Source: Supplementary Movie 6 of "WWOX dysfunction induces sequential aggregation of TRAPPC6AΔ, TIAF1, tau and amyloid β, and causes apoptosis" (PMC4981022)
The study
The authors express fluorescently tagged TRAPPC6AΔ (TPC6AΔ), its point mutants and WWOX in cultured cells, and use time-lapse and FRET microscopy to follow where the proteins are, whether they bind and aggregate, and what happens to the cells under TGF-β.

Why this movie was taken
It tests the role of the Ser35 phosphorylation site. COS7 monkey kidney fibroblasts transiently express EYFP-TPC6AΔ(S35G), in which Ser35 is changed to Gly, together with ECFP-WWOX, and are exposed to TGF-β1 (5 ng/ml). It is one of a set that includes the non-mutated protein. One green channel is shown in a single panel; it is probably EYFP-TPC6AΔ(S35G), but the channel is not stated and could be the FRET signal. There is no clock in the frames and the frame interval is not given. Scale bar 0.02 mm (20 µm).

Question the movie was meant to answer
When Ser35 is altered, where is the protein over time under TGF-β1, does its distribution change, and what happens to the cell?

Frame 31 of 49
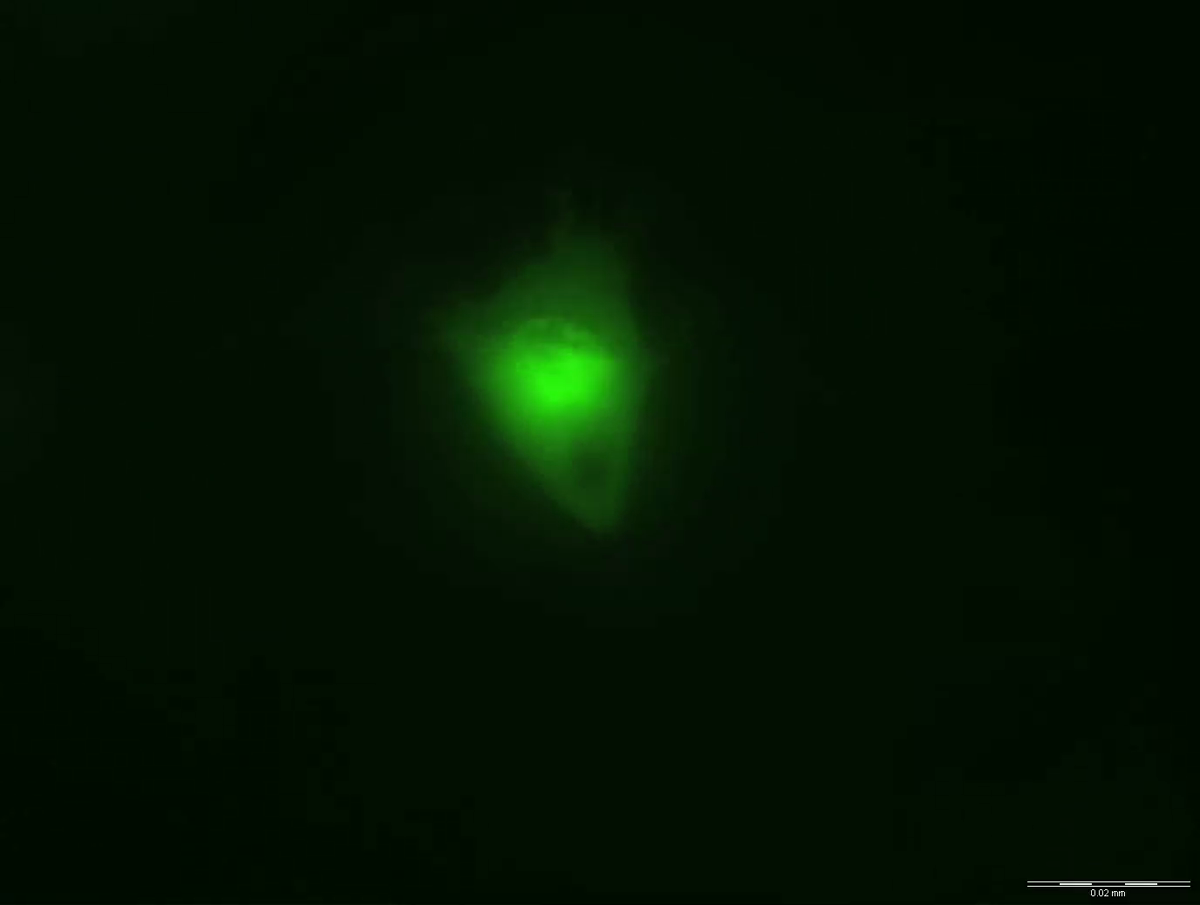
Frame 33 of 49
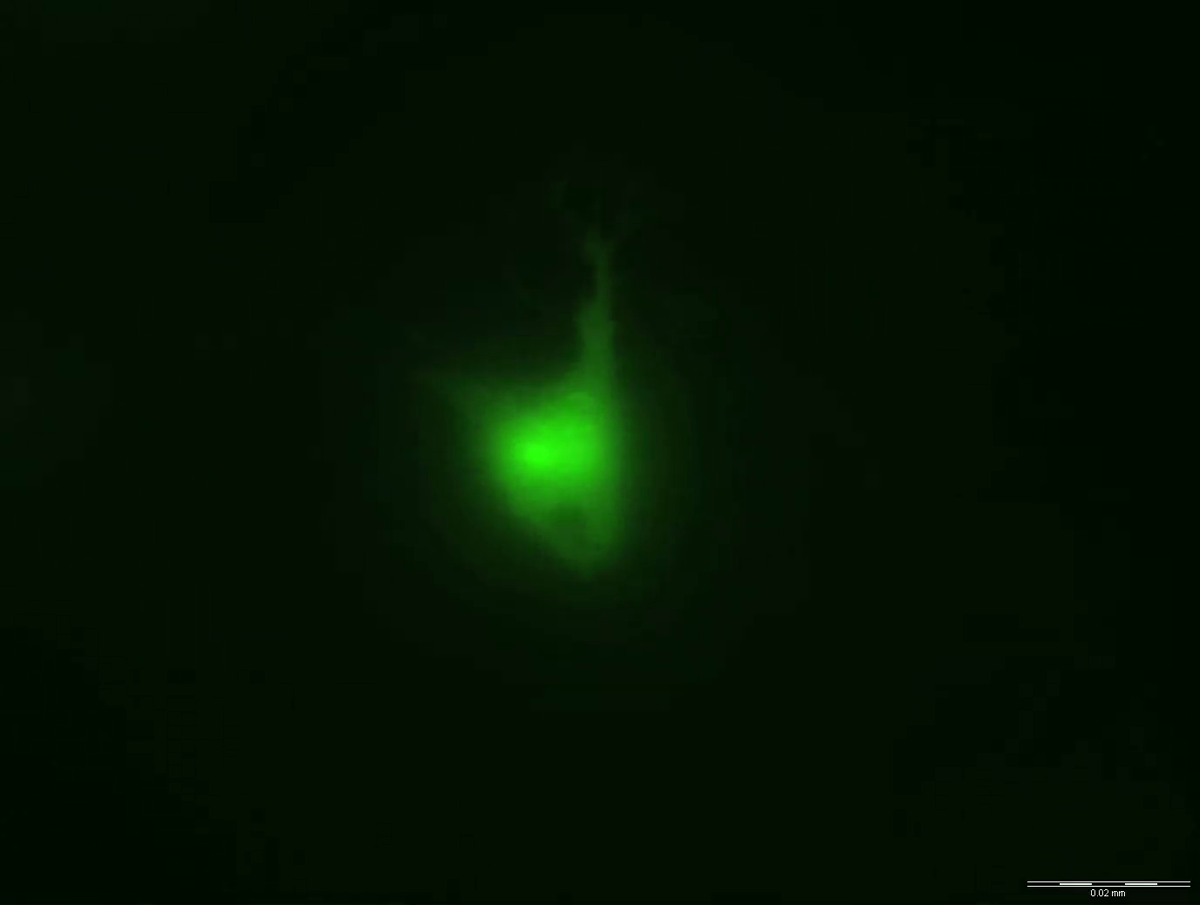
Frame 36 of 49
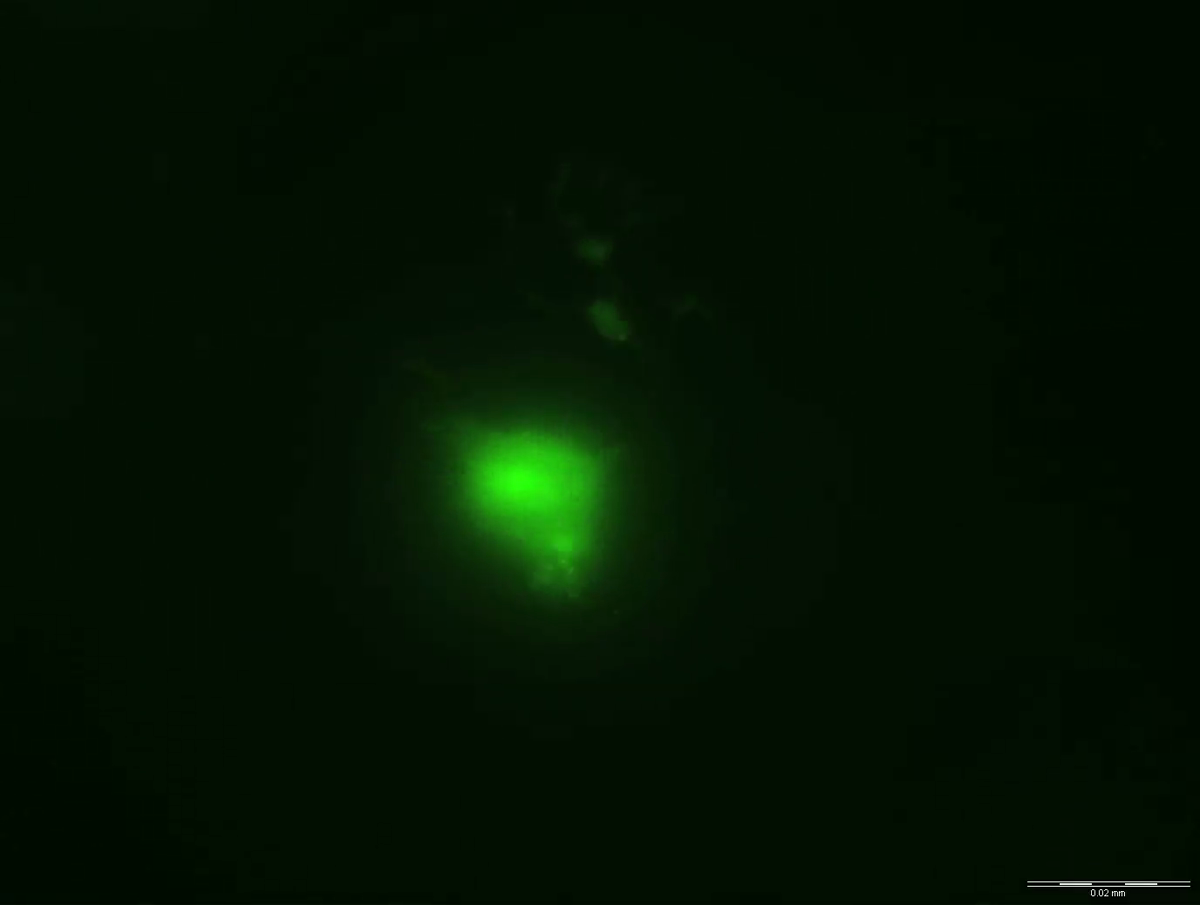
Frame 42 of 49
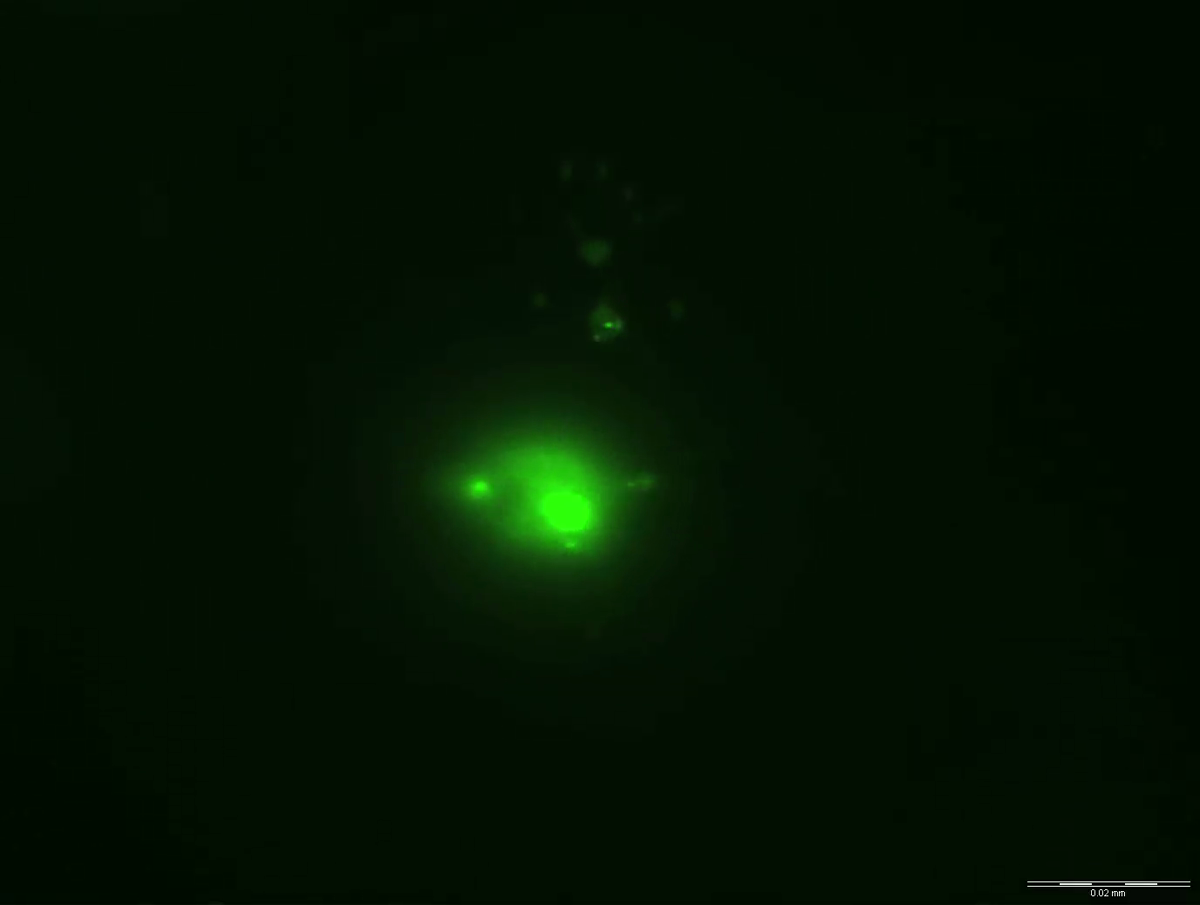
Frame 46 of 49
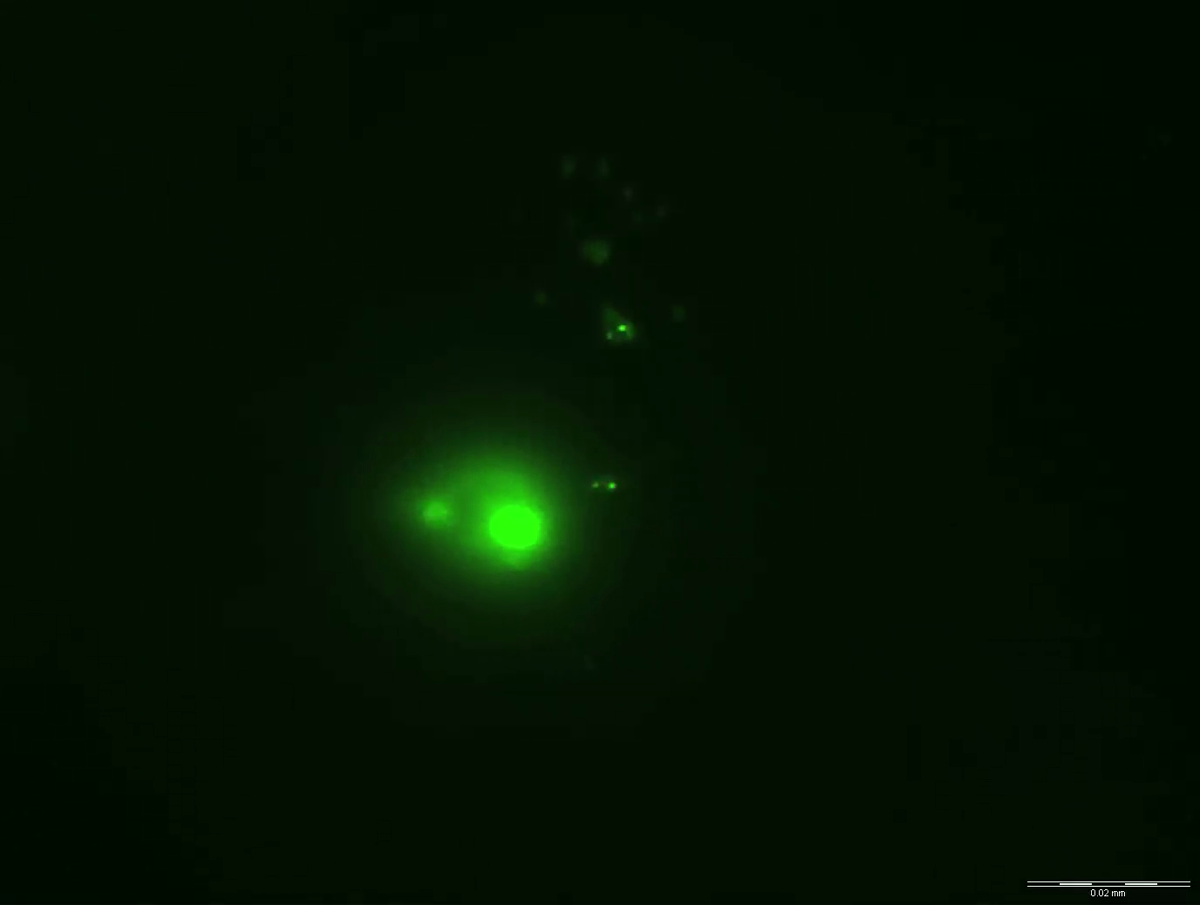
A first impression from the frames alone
The main compact body starts away from the nuclear peak, near the former vacuole and knobbly tip. Seen: at frame 36 the nuclear peak and a separate small bright spot at the tip coexist. By 38 a compact spot lies on that side while the broad peak persists, and by 40-42 the spot dominates. Inference: condensation of the nucleus in place would be expected at the nuclear peak, so this position favours a cytoplasmic inclusion (for example, one gathering near the centrosome or around collapsed vacuole membrane) or a displaced nuclear piece. This weakens the simple nuclear-collapse reading in the notes. Cell rotation between frames could still move the nucleus there.

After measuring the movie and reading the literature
Bright body grows off-centre after cell collapse
In one dying cell, glowing protein gathers into a dense ball that starts as a small spot about 9 micrometres from the cell's brightest region, but whether that ball is clumped protein or a piece of nucleus is untested.

This rests on one cell, and the decisive tests (a live DNA or lamin marker, z-stacks, an EYFP-only dying cell) are absent. What the bright body is made of is therefore inferred.

For thirty frames most fluorescence is nuclear; then the cell shifts, rounds and leaves a retraction tail. A dense body later dominates. The first reader's observation holds: in frame 36 a small maximum lies 9.4 µm from the broad peak, and both remain as separate maxima through frame 39. The small one becomes the main body, reaching about 5.8 µm in frame 49.

The separation is less clean than it looks. The first valley is only 16 levels deep, and in frames 37-38 a bright bridge joins the two away from the straight line. The broad peak is not an established nucleus, since nucleoli cannot be read after about frame 32; part of it later tightens into a second spot. Position near the former vacuole is approximate, 1.5-3.9 µm depending on how the vacuole is placed, and its collapse is not shown.

Growth from a seed argues against a nucleus simply shrinking in place. The best added evidence is a fragment left by the tail: its brightest 40 pixels rise from 4% to 15.5% of its light while its total varies without a trend. A neighbouring fragment hardly changes. That contrast argues against a general focus change, but also means only 1 of 2 measured fragments condensed. If the first has no nucleus, as its origin suggests, protein can condense without DNA.

My account is protein condensation, mainly cytoplasmic, during collapse (0.55); nuclear pieces remain a serious rival (0.33). Concentration by shrinkage is a possible trigger by analogy with yeast huntingtin inclusions, untested here.

The paper says apoptosis began at hour 15, probably through aggregation of WWOX with the mutant, and its figure of this cell stops at 10 h. In the movie the separate body becomes visible after collapse begins. That order does not rule out earlier aggregates: the broad peak has a flickering clipped core from frame 32. So the late body alone cannot serve as evidence that aggregation caused death.

Large single aggregates in COS-7 and growth by accretion are known, so this is a new case of a known kind. None of five other movies repeats it; in one, two rounding cells show no such body before the movie ends, and another is clipped.

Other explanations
1. Condensed nucleus or nuclear pieces, with left and main spots both nuclear (about 0.33). For: most signal is nuclear to frame 30; final size fits; the nucleus is not traceable after about frame 32; the bright bridge in frames 37-38 would suit an elongated nucleus breaking up. Against: start as a spot under 2 µm; punctum in the detached fragment.

2. The nucleus rotates or moves into the spot (about 0.06). For: the cell shifts by over 100 px between frames 30 and 32. Against: two maxima in frames 36-39.

3. Focus or clipping effect (about 0.06). For: rounding, blur, flicker of the clipped core in frames 32-37, slight sharpening of fragment B. Against: fragment A gains far more than B, and the body lasts to the end; background is 15 in every frame. A and B could lie at different heights.

A centrosomal aggresome is a subtype of the best explanation, about 0.1 of its 0.55. For: known in COS-7. Against: several sites, one in a detached fragment; no centrosome marker. Collapsed vacuole membrane as the site is not shown.

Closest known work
Nearest: PMC4981022 (opened; source): same cell; says death was probably due to aggregation; does not place or time the late body.

PMC1090566 (opened): COS-7 cells with a GFP-tagged EB1 mutant form single large perinuclear aggresomes; same single-body look and cell type; differs in building at the centrosome with no obvious effect on cell behaviour.

PMC6322900 (opened): polyglutamine aggresomes grow mainly by diffusion onto their surface; same growth from a small focus; different protein, not tied to collapse.

PMC8368079 (opened): yeast huntingtin inclusions need a threshold concentration; a possible mechanism by analogy only.

PMC4414138 (opened): same lab; TPC6AΔ puncta in COS7; S35G (in SK-N-SH) aggregates poorly without caspase 3 activation.

PMC4480731 (opened): same lab; shrinkage and nuclear condensation in staurosporine-treated COS7, which supports the nuclear rival.

PMC5864757 (opened): same lab; EYFP-TIAF1 aggregation said to precede apoptosis; opposite order from the visible body here.

Left as new: in one cell, the position and late timing of the body, and a punctum in one detached fragment.

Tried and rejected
Continuous slide of one object from peak to spot: disfavoured by two maxima, not excluded for an elongated object because of the bridge. General focus or gain change: does not explain fragment A against B, but a small focus share remains. Vacuole tracking: follows it in frames 20-30, unreliable in 31-38. Dark rims beside spots in band-pass images: not trusted, since the filter makes them. Repetition: none found in five movies. Searches for condensation of tagged protein in dying-cell fragments gave no match in the listed results.

